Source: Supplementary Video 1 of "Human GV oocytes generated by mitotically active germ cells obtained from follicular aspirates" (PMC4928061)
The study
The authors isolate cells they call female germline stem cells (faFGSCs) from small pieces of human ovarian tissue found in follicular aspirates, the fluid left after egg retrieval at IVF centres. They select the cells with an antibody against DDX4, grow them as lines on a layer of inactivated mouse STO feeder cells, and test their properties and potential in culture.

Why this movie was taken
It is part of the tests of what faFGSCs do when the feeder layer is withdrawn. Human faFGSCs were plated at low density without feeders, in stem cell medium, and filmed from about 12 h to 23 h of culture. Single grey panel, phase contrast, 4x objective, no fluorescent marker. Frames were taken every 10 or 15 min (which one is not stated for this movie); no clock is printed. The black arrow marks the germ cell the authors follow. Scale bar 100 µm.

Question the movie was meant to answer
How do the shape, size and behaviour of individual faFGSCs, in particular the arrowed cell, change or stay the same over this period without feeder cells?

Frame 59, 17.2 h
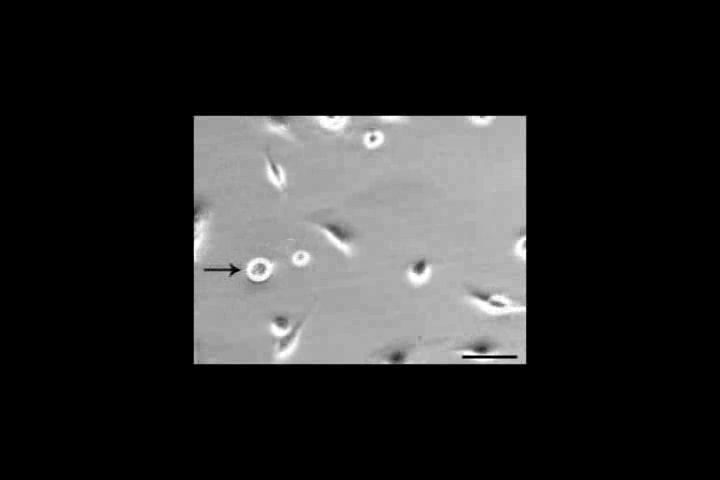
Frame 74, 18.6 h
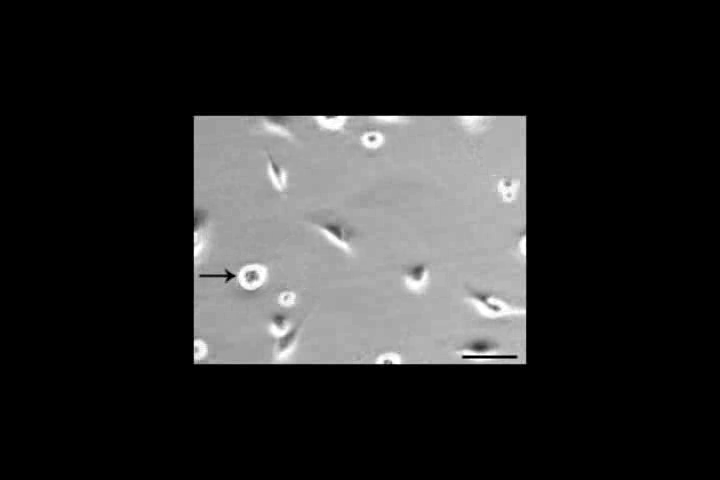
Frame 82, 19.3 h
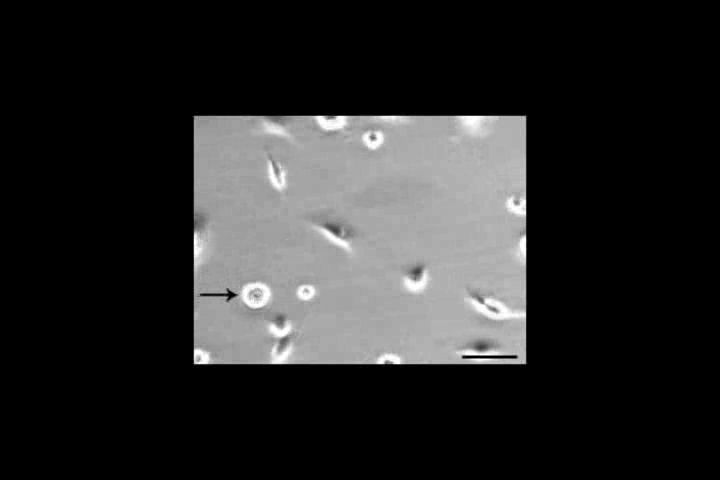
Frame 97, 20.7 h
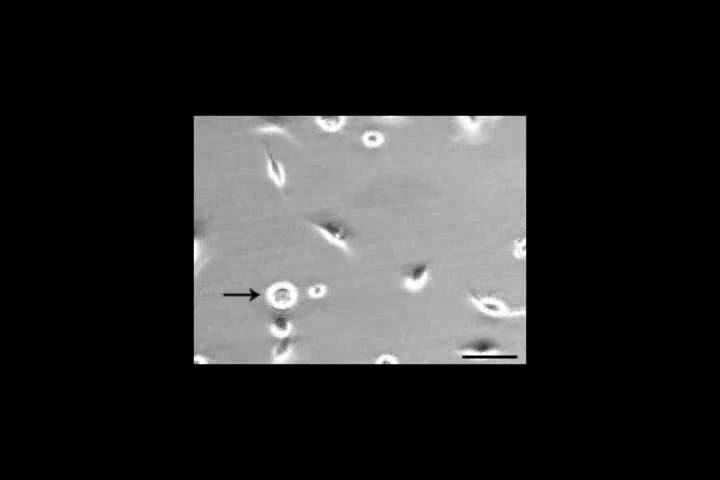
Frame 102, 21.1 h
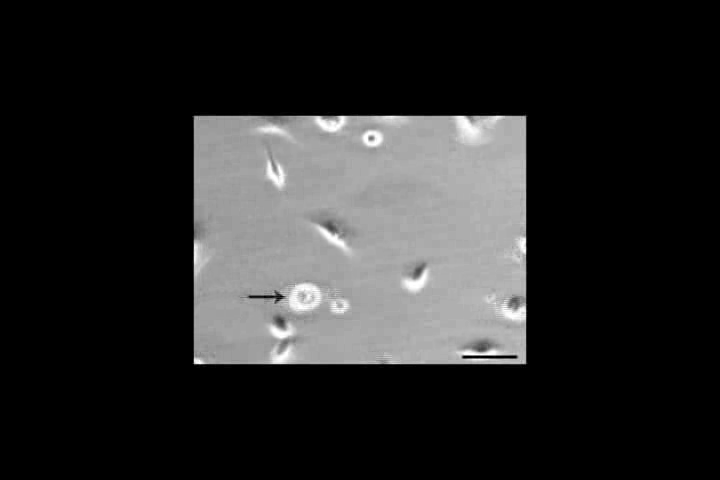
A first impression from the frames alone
The sphere's clear outer zone thickens for about six hours around a core that hardly grows. Seen: the outline widens from about 44 to 61 µm (halo included) while the dark granular core stays roughly 22-30 µm wide and becomes paler and patchier. The small round body and the rounded cell near the upper edge do not widen. Inference: balanced growth might be expected to enlarge the interior too. A selective change in the outer zone could mean organelle-poor cytoplasm swelling around a collapsed core, a fluid-filled membrane blister, early oncosis, a thick pericellular coat such as hyaluronan, or the cell rising so that its halo broadens. A coat or blister could also help explain why it never regrips the dish. The outline alone cannot be read as oocyte-like growth.

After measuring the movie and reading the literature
One detached round cell widens for seven hours
After letting go of the dish, one human ovarian cell widens in outline from about 45 to 61 µm over nearly seven hours while its dark centre does not grow and turns pale; swelling of the whole sphere is the likeliest but untested reason, and the clear "outer zone" may be only the bright ring that phase contrast draws around thick round cells.

The arrowed cell rounds up and leaves the dish at about 16:10-16:20, as the paper's stills show. Its outline first shrinks to about 45 µm, then widens to about 61 µm by 23 h. On unique frames the slope is 2.8 µm/h with R2 0.98, and four thresholds agree on the gain. The dark centre stays near 24-25 µm, then seems to shrink as it pales. In the same frames an attached round cell stays near 37 µm, and a small drifting companion stays near 32 µm until its track is lost after frame 99. The observation is confirmed, for one cell.

The test that would settle the cause, a membrane or volume dye with a focus series, cannot be run on this movie. The bright ring is clipped, and a thick sphere in phase contrast makes rings by itself: in a simple model they appear without any shell and move with radius, index and focus. Bright-field images of other oocyte-like cells in the paper are granular to the edge. So a selective change of an outer compartment is not shown. The reader's warning that the outline alone is not oocyte-like growth holds.

Swelling of the whole cell is the likeliest biology, at about even odds. Taken literally the width means a 2.3-fold gain in volume in under seven hours, and interior and surrounding fringe lose contrast together, as dilution would cause; both steps are inference. The main rival is optical. Late on, the cell drifts faster, its core pales, its edge softens and its fringe fades, all of which lifting out of focus could produce, and the trend in frames 104-124 is weak (R2 0.16). Against it, widening at 2.85 µm/h was already under way in frames 52-98, and the companion kept its size. Oncosis cannot be excluded without a viability dye.

The result did not repeat. In the granulosa-cell movie 0 of 2 arrowed cells widen steadily after rounding; automatic tracking of the upper one was unreliable and conditions differ, but this counts against generality.

The paper reports release of large spheres and population sizes at fixed times; I found no size trace of a released cell. Swelling in dying cells and enlargement of oocyte-like cells over days are known. What is left is one unreplicated example, hinting that some 'oocyte size' may be gained after detachment. Whether such cells are germ cells is disputed.

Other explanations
1. Optical only (cell lifts, halo broadens), about 22%. For: late drift is faster, core pales, fringe fades, edge softens; in the model defocus alone moves the apparent radius of a 20 µm-radius sphere from about 15 to 26 µm. Against: the companion also drifts and keeps its size through frame 99, though it may sit at another height; smooth widening precedes the main paling. Not excluded without a focus series.
2. Oncosis or a fluid-filled blister round a collapsed core, about 12%. For: swelling and paling. Against: near-concentric, no off-centre balloon or rupture by the end. No viability dye.
3. True oocyte-like growth, about 8%. For: OLCs are larger over days with RA/granulosa cells. Against: hours, and feeder-free sizes flat from 24 to 96 h.
4. Pericellular coat, about 4%. For: core does not grow. Against: hydrated coats should give little phase contrast (established knowledge); no zona by the paper. Untested.
5. Real organelle-poor cytoplasm around a nucleus, about 4%. Fig. 4C shows a roughly 30 µm nucleus in a 48 µm cell (read by eye), so the core may be partly nucleus. Untested.

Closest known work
Nearest: PMC4928061 (source, opened): same cell and its release; sizes only as population snapshots over days. Left as new: one cell's continuous size record after release.
PMC4234975 (opened, passages): ovarian stem cells enlarge with more cytoplasm and lower nucleus-to-cytoplasm ratio; same direction, but days to weeks.
PMC10657445 (opened, passages): oncotic swelling in regulated necrosis; same kind of change, other cells and triggers.
PMC10165398 (opened, passages): interphase rounding on detachment; passages found mention volume gain only for mitosis.
PMC5364506 (opened, passages): the phase-contrast halo is a long-known edge artefact that can upset threshold segmentation.
PMC7052271 (opened, passages): cells selected with the same DDX4 antibody (ab13840) from ovarian cortex were perivascular; identity of the arrowed cell is disputed.

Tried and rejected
Field-wide focus drift or grey-level change: rejected, two control cells stay constant. Threshold choice: four agree. Duplicate frames: unique frames give the same trend. Interlaced or touching frames: excluded, trend stays. Ring brightening alone: unlikely, flank is softer rather than steeper. Dark/bright boundary as a physical zone: not accepted, clipped ring and model. The model does not match the observed profile in detail and cannot choose between swelling and defocus. Late lower-left rounding cell as a second case: not usable, overlap and edge.

